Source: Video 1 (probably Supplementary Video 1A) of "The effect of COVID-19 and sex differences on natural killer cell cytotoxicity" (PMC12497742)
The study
The authors isolate primary human natural killer (NK) cells from the blood of healthy donors and of patients hospitalized with COVID-19, mix them with 721.221 tumor target cells, and compare how the NK cells work.

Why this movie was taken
It is part of the live imaging of NK cells with target cells. Cresyl violet labels the NK cell granules (red) and Tubulin Tracker Green labels microtubules (green), used to locate the microtubule-organizing center (MTOC). The grey image shows cell outlines and appears to be transmitted light. Single panel, 60x oil objective. The stated rate is one image per minute, for 60 min (healthy) or 80 min (patient); this file has 52 frames. No clock or scale bar is visible in the first and last frames. The file has no caption; it is probably the healthy-donor movie, but donor status is not certain.

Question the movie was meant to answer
Where are the granules and the MTOC relative to the contact with the target cell over time, and what shape does the contact take?

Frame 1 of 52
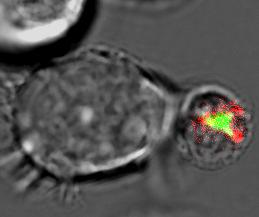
A natural killer cell, the small round cell carrying both dyes, sits against a much larger unlabelled cell, presumably a 721.221 target, with another large cell nearby. The 721.221 line lacks most surface HLA class I, so it gives NK inhibitory receptors little to bind and activating signals can dominate. In NK cells generally, such signals build an actin-rich synapse. Dynein draws the lytic granules along microtubules to the MTOC, and the MTOC then moves to the synapse, where granules can fuse and release perforin and granzymes. The movie tests whether and when this polarization happens, and how the contact changes shape. Cresyl violet probably marks the granules through their acidity, so it shows their position but does not by itself prove secretion.

Here the NK cell looks touching or nearly so, but not yet polarized. Its tubulin signal is concentrated near the cell centre, probably around the MTOC, with a gap of cytoplasm before the target. Granules are scattered around it, and the brightest clusters lie on the side away from the target. The NK cell remains round, meeting the target's tapered end over a narrow front, which suggests an early or weak contact. The target still has an intact outline and fine processes at its opposite end, with no blebbing.

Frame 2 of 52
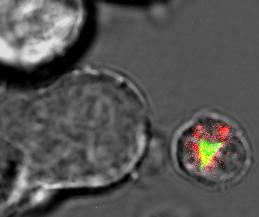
The NK cell and its target have not consolidated a synapse. If they touched at the start, the contact has loosened: the target's tapered end has drawn back into a blunt, rounded front, leaving a clear gap in this focal plane. A faint out-of-focus structure in the gap could be a thin protrusion or tether, so complete separation is not certain. The other large cell shifted too, so some of the movement is field drift, but drift cannot explain the wider gap.

Inside the NK cell, the brightest granule clusters have left the side away from the target and now lie along a flank, with some granules nearer the target. The tubulin-rich zone remains near the centre. The granule-poor region, perhaps the nucleus, has turned in the same direction, so the whole cell probably rolled, as a weakly held lymphocyte could, rather than drawing its granules to the MTOC. The target shows no blebbing.

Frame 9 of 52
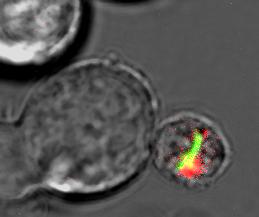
The natural killer cell has partly gathered its granules and re-engaged the target, but has not aimed them at it. Scattered at first, the granules condense over about three minutes into a mass beside the tubulin-rich zone, before close contact is evident: their mean distance from the tubulin centre falls from nearly half a cell radius to just over a third. This resembles dynein-driven convergence, which in other NK cells is rapid, follows adhesion receptor engagement and precedes commitment to killing (PMC9088006); the earlier touch or a thin tether outside this plane could have triggered it. The gap then narrows, and in the last two frames the membranes abut over a narrow front.

The granule mass swings from the target-facing side to a flank, while the tubulin signal stretches into a bar across the cell, with most granules fanned out at one end and a few at the other. Convergence is therefore incomplete and has loosened somewhat by the current frame. The presumed nuclear region turns the same way, and is now nearer the contact. This shared turn supports rolling over selective MTOC repositioning, although the tubulin also changes shape.

The target has rounded its near end behind a narrower neck, probably by its own contractility; it shows no clear blebbing or lysis.

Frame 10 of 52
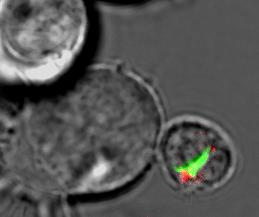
The natural killer cell keeps its contact with the target without visibly strengthening it, while its tubulin and granules turn back toward the target, though they are not yet docked there. The two membranes still meet only over a narrow front, no wider than a minute ago, so adhesion, probably through integrins, has not yet spread into a flattened, actin-rich synapse.

The tubulin bar has tilted by about a quarter of a right angle and broadened into a wedge, with one end closer to the contact's edge. The main granule mass has moved the same way, reversing its earlier swing toward the flank. Because the bar's far end turned too, rolling could still explain much of this; the wedge shape suggests some microtubule rearrangement or a different optical section. Less granule signal is visible, but the focus has shifted, so this is not evidence of degranulation.

The neighbouring large cell has moved against or over the target, obscuring its neck. The target's visible border remains smooth, without blebbing.

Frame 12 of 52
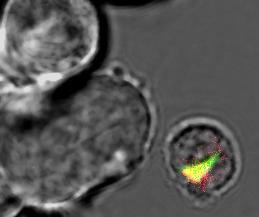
The natural killer cell has lost its visible contact with the target while drawing its granules closest yet around the microtubules. The gap opens within a minute and then widens. The target's front retreats as the NK cell shifts slightly the other way, which shared drift cannot explain. The narrow adhesion was probably too weak to resist target contraction or a tug from the moving neighbour, although a tether outside this plane remains possible.

Cresyl violet now overlaps the broad end of the tubulin wedge instead of lying beside it, and its mean distance from the tubulin centre falls to about a third of a cell radius. This is consistent with tighter granule convergence on the MTOC, although a focus change could also superimpose them. That end lies on the target-side flank, so convergence seems to outlast close contact, without docking. The NK cell also pushes out a small, irregular protrusion from the flank near its granules, perhaps exploratory ruffling or a bleb.

Small rounded knobs along the target's border, faintly present before, are more distinct. They could be blebs or ruffles, and are not evidence of killing.

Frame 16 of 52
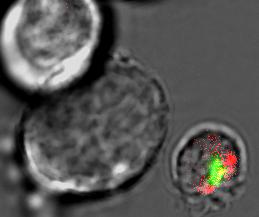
The natural killer cell is now searching rather than preparing to kill: it ruffles actively along one flank while its granules and microtubules turn away from the target. The small protrusion seen earlier persists as irregular, shifting folds that first reach toward the target's side, then move along the flank and broaden. This favours ruffling, probably actin-driven, over a bleb.

The tubulin wedge shortens and turns upright in the half of the cell away from the target, leaving the granule-poor, presumably nuclear region facing it. Cresyl violet separates into clusters either side of the tubulin, one at the far side and one by the ruffles. The tight convergence has therefore loosened, or its earlier overlap was partly superposition; rolling could account for the turn.

Meanwhile the target draws in its neck and rounds up, probably by cortical contraction, as the neighbour moves off it. This brings its front nearer again, without clear contact. Its border knobs mostly fade, which argues against progressive death blebbing.

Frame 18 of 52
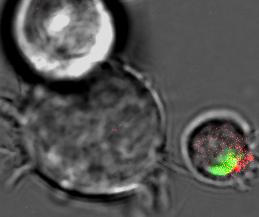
The natural killer cell is now linked to its target by a thin tether, but its killing machinery points the other way. As the gap widens over these two minutes, a broad, web-like bridge first spans the two cells and then narrows to a fine strand running from the target's puckered edge to the NK cell's flank. This lends weight to the earlier guess of a tether, which could be a membrane strand drawn out from residual adhesion or a protrusion from either cell.

The tubulin signal curves into a crescent around the presumed nucleus, then compacts along the flank. Cresyl violet gathers beside it, mostly on the side away from the target, and then looks weaker and more diffuse, which a focus shift could explain. The ruffles have moved around to that far side too, and the NK cell shifts slightly that way, so it may be crawling off, with rolling also contributing.

The target shows more fine processes along its edges, but no lysis.

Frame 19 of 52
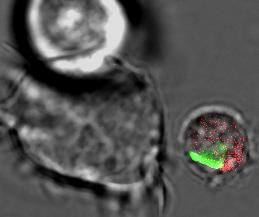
The natural killer cell has swung its microtubules back toward the target, but the granules lag behind and no synapse has re-formed. The compact tubulin mass is now a bar along the flank, one end reaching the target-facing side. The brightest Cresyl violet sits at the bar's opposite end, with more signal spread along the far side and through the cell. The ruffles have shifted around the edge in the same direction as both labels, so rolling again explains much of the turn, although the tubulin's elongation suggests some rearrangement or a new optical section. The diffuse granule signal could mean looser convergence, but focus matters too.

The tether is no longer visible; it has snapped, retracted or left this plane. The gap remains, perhaps slightly narrower.

The target changes shape most, going from rounded to wedge-like, with a straighter near edge and folds at the corner where the tether was attached. Its own contractility or its overlying neighbour, which has also shifted, may be responsible. It shows no clear lysis.

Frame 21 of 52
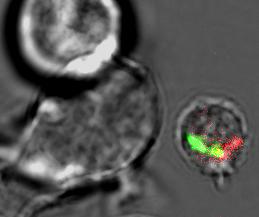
The natural killer cell holds its microtubules and granules apart, with only the first hint that the granules are returning, and still has no synapse. Tubulin first curves around a dark, perhaps organelle-filled pocket, then settles as a bar with one end toward the target. Cresyl violet first brightens on the far side, leaving its centre about 0.6 of a cell radius from that of the tubulin, then condenses into a band running from the bar's inner end, where the labels now overlap slightly, to the far side. The separation has barely shortened, so this is at most the start of renewed dynein-driven convergence; superposition or refocusing could give the same overlap. The granules remain behind the tubulin's target-facing end.

A short protrusion appears on the far side, then a stalked one on the flank near the granules, while the tubulin holds roughly the same orientation. Rolling therefore explains little here; the cortex is probably extending and retracting separate protrusions, none of them toward the target.

The target's lower edge briefly bows inward between fibre-bearing corners, as in a contractile cell pulling on anchor points. Its near corner then retracts and its front rounds up, with the gap still open and no clear lysis.

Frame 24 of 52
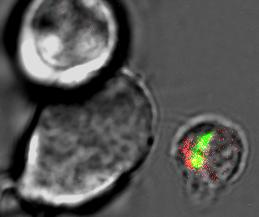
The natural killer cell has now gathered its granules back onto its microtubules and has them on the side facing the target, but there is still no contact to deliver them through. Over three minutes the mean distance of Cresyl violet from the tubulin centre shrinks from more than half to about 0.4 of a cell radius, as expected of renewed dynein-driven convergence. Meanwhile the tubulin bar turns by roughly a quarter turn, its target-facing end swinging away, while Cresyl violet travels further, from the far side along the ruffling flank to the target side. The labels overlap at the bar's near end.

The presumed nuclear region turns to the far side too, so rotation of the cell interior explains part of the movement, but not why the granules outrun the bar and close on it. The stalked protrusion does not follow in the first minute, so the interior may have turned beneath the cortex, unless that protrusion was replaced. It gives way to broader ruffles that end toward the target's side. Without a visible synapse, this orientation could be chance rather than targeting.

The target pulls in its spread corners and rounds its lower border, suggesting loss of anchorage, without clear blebbing or lysis.

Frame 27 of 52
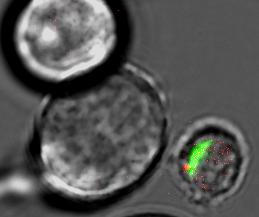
The natural killer cell now faces its target with granules and microtubules on the near side, and the two cells are almost touching again. The gap holds at roughly a quarter of the NK cell's diameter for the first minute, then narrows over the next two as the target's front advances and rounds. A small point of NK membrane now reaches into the remaining space, perhaps a probing contact, but no flattened synapse is visible.

Cresyl violet first loosens, then is reduced to two clusters and finally one small spot beside the tubulin bar's lower end, near the target-facing membrane. The total visible signal drops by more than half as this happens, while the granules' mean distance from the tubulin centre hardly changes, so the smaller spot reflects less visible signal rather than tighter convergence. Because the cells have not yet formed a synapse, refocusing, bleaching or loss of acidity is more likely than directed secretion. The bar lies along the target-facing side, while the presumed nuclear region stays behind. This orientation has persisted, making it less likely to be chance. The ruffles sweep briefly to the far side, then shrink.

The target loses its spread corner and becomes nearly circular, suggesting lost anchorage or cortical contraction. Its outline stays smooth, without lysis.

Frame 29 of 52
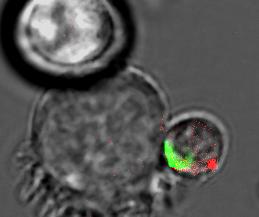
The natural killer cell has re-formed a contact, its broadest yet, and its microtubules now lie against it, but most visible granules do not. The membranes first meet and a minute later are pressed flush, while the NK ruffles largely disappear, as if the probing edge had been replaced by firmer adhesion. The tubulin bar becomes a crescent along the contact and lower flank, consistent with MTOC docking, although the MTOC is not resolved.

The small granule spot first stays on the target-facing side of the tubulin, then vanishes there. A bright Cresyl violet mass on the flank away from the target probably grew from, or came into focus at, a fainter cluster already there, with a trail leading to the tubulin. Polarization is therefore split. Faint signal at the contact's upper edge and over the target is too sparse to show secretion.

The target develops a ragged lower border of knobs and folds, starting as contact forms. This could be blebbing, ruffling or re-spreading, with refocusing contributing; lysis is not evident.

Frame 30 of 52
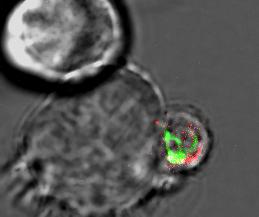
The natural killer cell is tightening its hold on the target and bringing granules toward the contact, the best-aligned arrangement so far. Its body moves closer to the target and its near side flattens into a longer front, as expected when adhesion and actin spread a synapse.

Tubulin still lines this front, with its densest part at the contact's lower corner, but it now loops around dark pockets and has a second arc on the far side. This may be microtubules bent around the nucleus or organelles, although a clear focus change could reveal the same pattern. The compact far-side granule mass becomes a streak along the lower flank, leading to that tubulin, where Cresyl violet now overlaps it. This fits granules being hauled toward the MTOC, so the split polarization is easing.

A small Cresyl violet spot at the contact's upper edge, apparently on the target side, could be a granule in an NK protrusion or transferred material; it does not prove secretion.

The target broadens and loses many of its ragged knobs, favouring re-spreading over death blebbing.

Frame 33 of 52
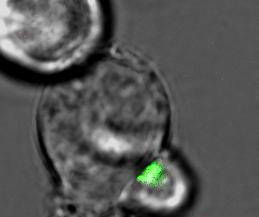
The natural killer cell now reaches the most complete polarization so far: tubulin, and briefly the granules, sit at the synapse with the presumed nucleus behind. Its microtubules first straighten into a bar along the contact. A minute later a bright Cresyl violet cluster appears at the contact's lower corner, on the target side of the bar and overlapping its end, as expected if dynein has gathered granules at a docked MTOC. Tubulin then compacts into a wedge pointing into the contact.

In that last minute Cresyl violet almost disappears. Granule fusion would disperse the acid-trapped dye, so secretion is possible, but the signal fades throughout the cell as the focus changes, so it is not proven.

The NK cell also shifts around the target's flank and flattens against it, so adhesion survives movement that earlier contacts did not. The target rounds up and shows a bright internal patch near the contact, perhaps a vacuole, fold or focus effect; its border remains intact, without clear lysis.

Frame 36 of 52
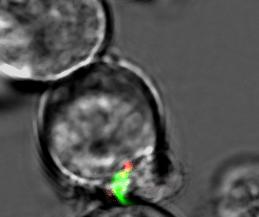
The natural killer cell has now docked its granules at the synapse, the clearest lytic polarization so far. Cresyl violet returns within a minute on the target-facing end of the tubulin bar, then condenses into a streak flush against the contact, with tubulin just behind it. This fits granules gathered around a docked MTOC. The return means the earlier near-disappearance was probably mostly focus, not bulk secretion.

As the streak forms, the NK cell presses into the target, whose front is indented around it, as strong adhesion and actin-driven pushing could produce. By the last frame the NK cell looks spread and irregular along the target, and Cresyl violet shrinks to a small spot at the contact. Limited secretion is possible, but the focus has shifted again.

Tubulin meanwhile stretches away from that spot toward another large cell arriving beneath, with faint Cresyl violet beside it. The NK cell could be squeezed between the two or engaging both. The target looks somewhat smaller but keeps an intact border, without clear lysis.

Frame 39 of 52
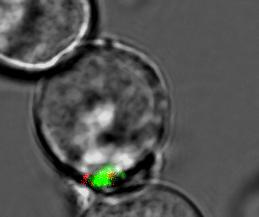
The natural killer cell keeps its microtubules at the synapse while it flattens into a thin wedge between its target and the cell beneath. The tubulin bar, which pointed from the target toward that second cell, tilts steadily over three minutes and compacts into an oval along the target's border. This favours continued engagement of the first target over a switch to the second, with the flattening probably due to adhesive spreading, compression by the approaching cell, or both.

The granules no longer form one docked cluster. Cresyl violet first stays at the tubulin's target-facing end, then weakens and ends as a small patch at the contact's far edge and another overlapping the tubulin. Some granules may have been released or dispersed, but changing focus prevents a firm conclusion.

The target rounds and broadens, so its earlier apparent shrinkage was probably not lasting volume loss. Bright patches appear inside it near the contact, perhaps vacuoles or refraction, but its border remains smooth, without blebbing or clear lysis.

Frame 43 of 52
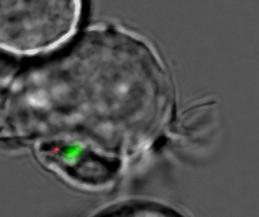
The natural killer cell holds its target as a flattened cap with its microtubules still near the synapse, even after the cell beneath separates. Because it stays flattened once that gap opens, adhesion explains its shape better than compression. Tubulin remains compact close to the contact. Cresyl violet condenses onto its side for three minutes, consistent with the remaining granules regathering around the MTOC. In the last minute that spot disappears and a smaller one appears on the opposite side, toward the NK cell's thin edge, while the visible tubulin shrinks by about half. The simultaneous change in both labels favours a different optical section, although dispersal or interior rotation is possible; secretion is not shown.

The target abruptly stops being round. It puts out fine processes on one flank and a finger on the other, which gives way to a thin, folded veil, while its body elongates toward the first flank. This resembles actin-driven spreading and ruffling, perhaps unrelated to attack, although the veil could be an early, thin-walled bleb. The bright internal patches near the contact fade, so they were not lasting damage. Lysis is still not evident.

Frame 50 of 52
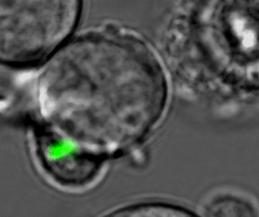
The natural killer cell keeps its contact while its body draws up from a flattened cap into a dome, perhaps because its cortex is regaining tension. Its microtubules fade from view over the first minutes and almost vanish at frame 47, then return in full a minute later as a compact mass near the contact, ending as a bar with one end against it. So brief a loss is better explained by the structure leaving the optical section than by disassembly.

Its visible granules are gone by the end. A Cresyl violet spot lies beside the contact on the other side of the tubulin at frame 44, and a fainter speck lies between tubulin and target at frame 46. While tubulin is also faint, focus can explain their disappearance; once tubulin returns, none reappears. Yet this is the end of a long decline: about four fifths of the initial signal had already been lost before the stable contact formed. Bleaching, loss of acidity or granules outside the plane are therefore at least as plausible as late secretion. The faint specks at the target's far border are too sparse to indicate delivery.

The target withdraws its elongated flank and veil and rounds up, which favours ruffling over a death bleb. A small knob remains near the contact, without clear lysis. The grainy, probably dying cell alongside drifted in, so its state says nothing about this attack.

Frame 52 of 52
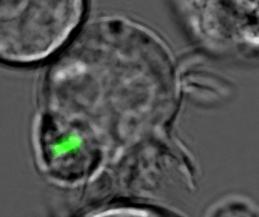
The natural killer cell ends the movie still engaged, its microtubules near the contact but its granules no longer visible. Its boundary with the target becomes hard to follow, through tighter adhesion, overlap or refocusing, so whether it has settled deeper is uncertain. The tubulin bar turns slightly but keeps one end toward the contact, consistent with an MTOC held at the synapse. Cresyl violet shows no separate spot; the only residual signal coincides with the tubulin itself and is probably crosstalk. Secretion remains unproven, because fading or loss of acidity would look the same.

The target changes most, and away from the contact. A knobbly fringe forms along its lower border, then within a minute becomes a broad, granular apron with a stiff-looking spike, while a thin, leaf-like veil opens on its far flank. The folds and spike favour renewed actin-driven spreading and ruffling, as in its earlier reversible episodes, over rounded death blebs. Attack-induced membrane injury remains possible, since the movie stops before these protrusions can resolve. Lysis is not shown.

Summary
A natural killer cell kills by adhering to a target, gathering lytic granules along microtubules to the MTOC, and bringing both to the synapse. Here these steps came apart and reversed before aligning (times assume one frame per minute). At 0 min the NK cell was touching or nearly touching its target, with scattered granules. Granules partly converged by about 4–7 min and were tightest at 10–11 min, but the narrow contact made at 7–9 min was lost by 10 min. The NK cell then ruffled, held a thin tether at about 17 min, and its granules and microtubules moved apart (18–20 min) and regathered. From 23 min both lay on the target-facing side, before contact. Contact re-formed at 27–28 min and lasted to the end (51 min). Tubulin stayed near it when visible, and granules docked most clearly at about 34 min. The NK cell then moved around the target, flattened into a cap and rounded into a dome. Cresyl violet declined through most of the movie, starting well before stable contact, and was gone by the end. The target kept changing shape, without clear lysis.

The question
Partly answered. Early granules were scattered (frame 1), gathered but not stably aimed (frames 5–12), or well away from the tubulin (19–21). Granules and tubulin faced the target by frame 24, although whole-cell or interior rotation could explain part of this. Tubulin lay at the contact from frame 29, and granules reached it in frames 32–36, most clearly in 35. Later granules were patchy (39–44), then absent (48–52). The contact went from narrow or absent to flush (29), flat (30), indented (35–36), cap-like (43) and hard to trace (52). The MTOC itself is never resolved, only a tubulin-dense bar. The displayed tubulin area is nearly constant in frames 1–42, as if each frame were rescaled, so its brightness is no guide to focus or bleaching. Changing focus and a single plane limit certainty, and secretion and killing are not shown.

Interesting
First, granules converged, partially and reversibly, before visible stable contact: their mean distance from the tubulin centre fell from about 0.5 to a third of a cell radius (frames 1–12), rose to about 0.75 (frame 20) and fell again to 0.4 (frame 24). In other NK cells convergence precedes commitment to killing and can even be induced by high-dose IL-2 without adhesion (PMC9088006), so brief touch or a hidden tether might suffice. Moderate confidence, because these are distances in one plane. Test with volumetric imaging, an integrin ligand without activating ligands, and dynein inhibition.

Second, the NK cell travelled around the target, through roughly 110 degrees, while tubulin stayed near the contact (frames 29–52). This may be a mobile synapse, although target rotation or pushing by neighbours could contribute. High confidence in the relative movement, low in its cause. Test with surface-marked targets, actin imaging and isolated pairs. Tubulin Tracker Green is taxane-based and might stabilize microtubules, so an MTOC reporter such as centrin is a useful control.

Third, about four fifths of the visible Cresyl violet disappeared by frame 27, before the stable contact, and the rest during engagement. The early loss cannot be delivery through that later synapse, so the late loss is weak evidence for secretion; bleaching, de-acidification and focus are simpler. In the paper's second movie, an NK cell still shows some Cresyl violet after 84 frames at a contact, so total loss is not inevitable, but imaging settings may differ. The target's late veils and spike could be ordinary ruffling. Low confidence in any secretion. Test with unengaged NK cells imaged identically, pHluorin-LAMP1, target calcium and propidium iodide, and perforin-deficient NK cells.

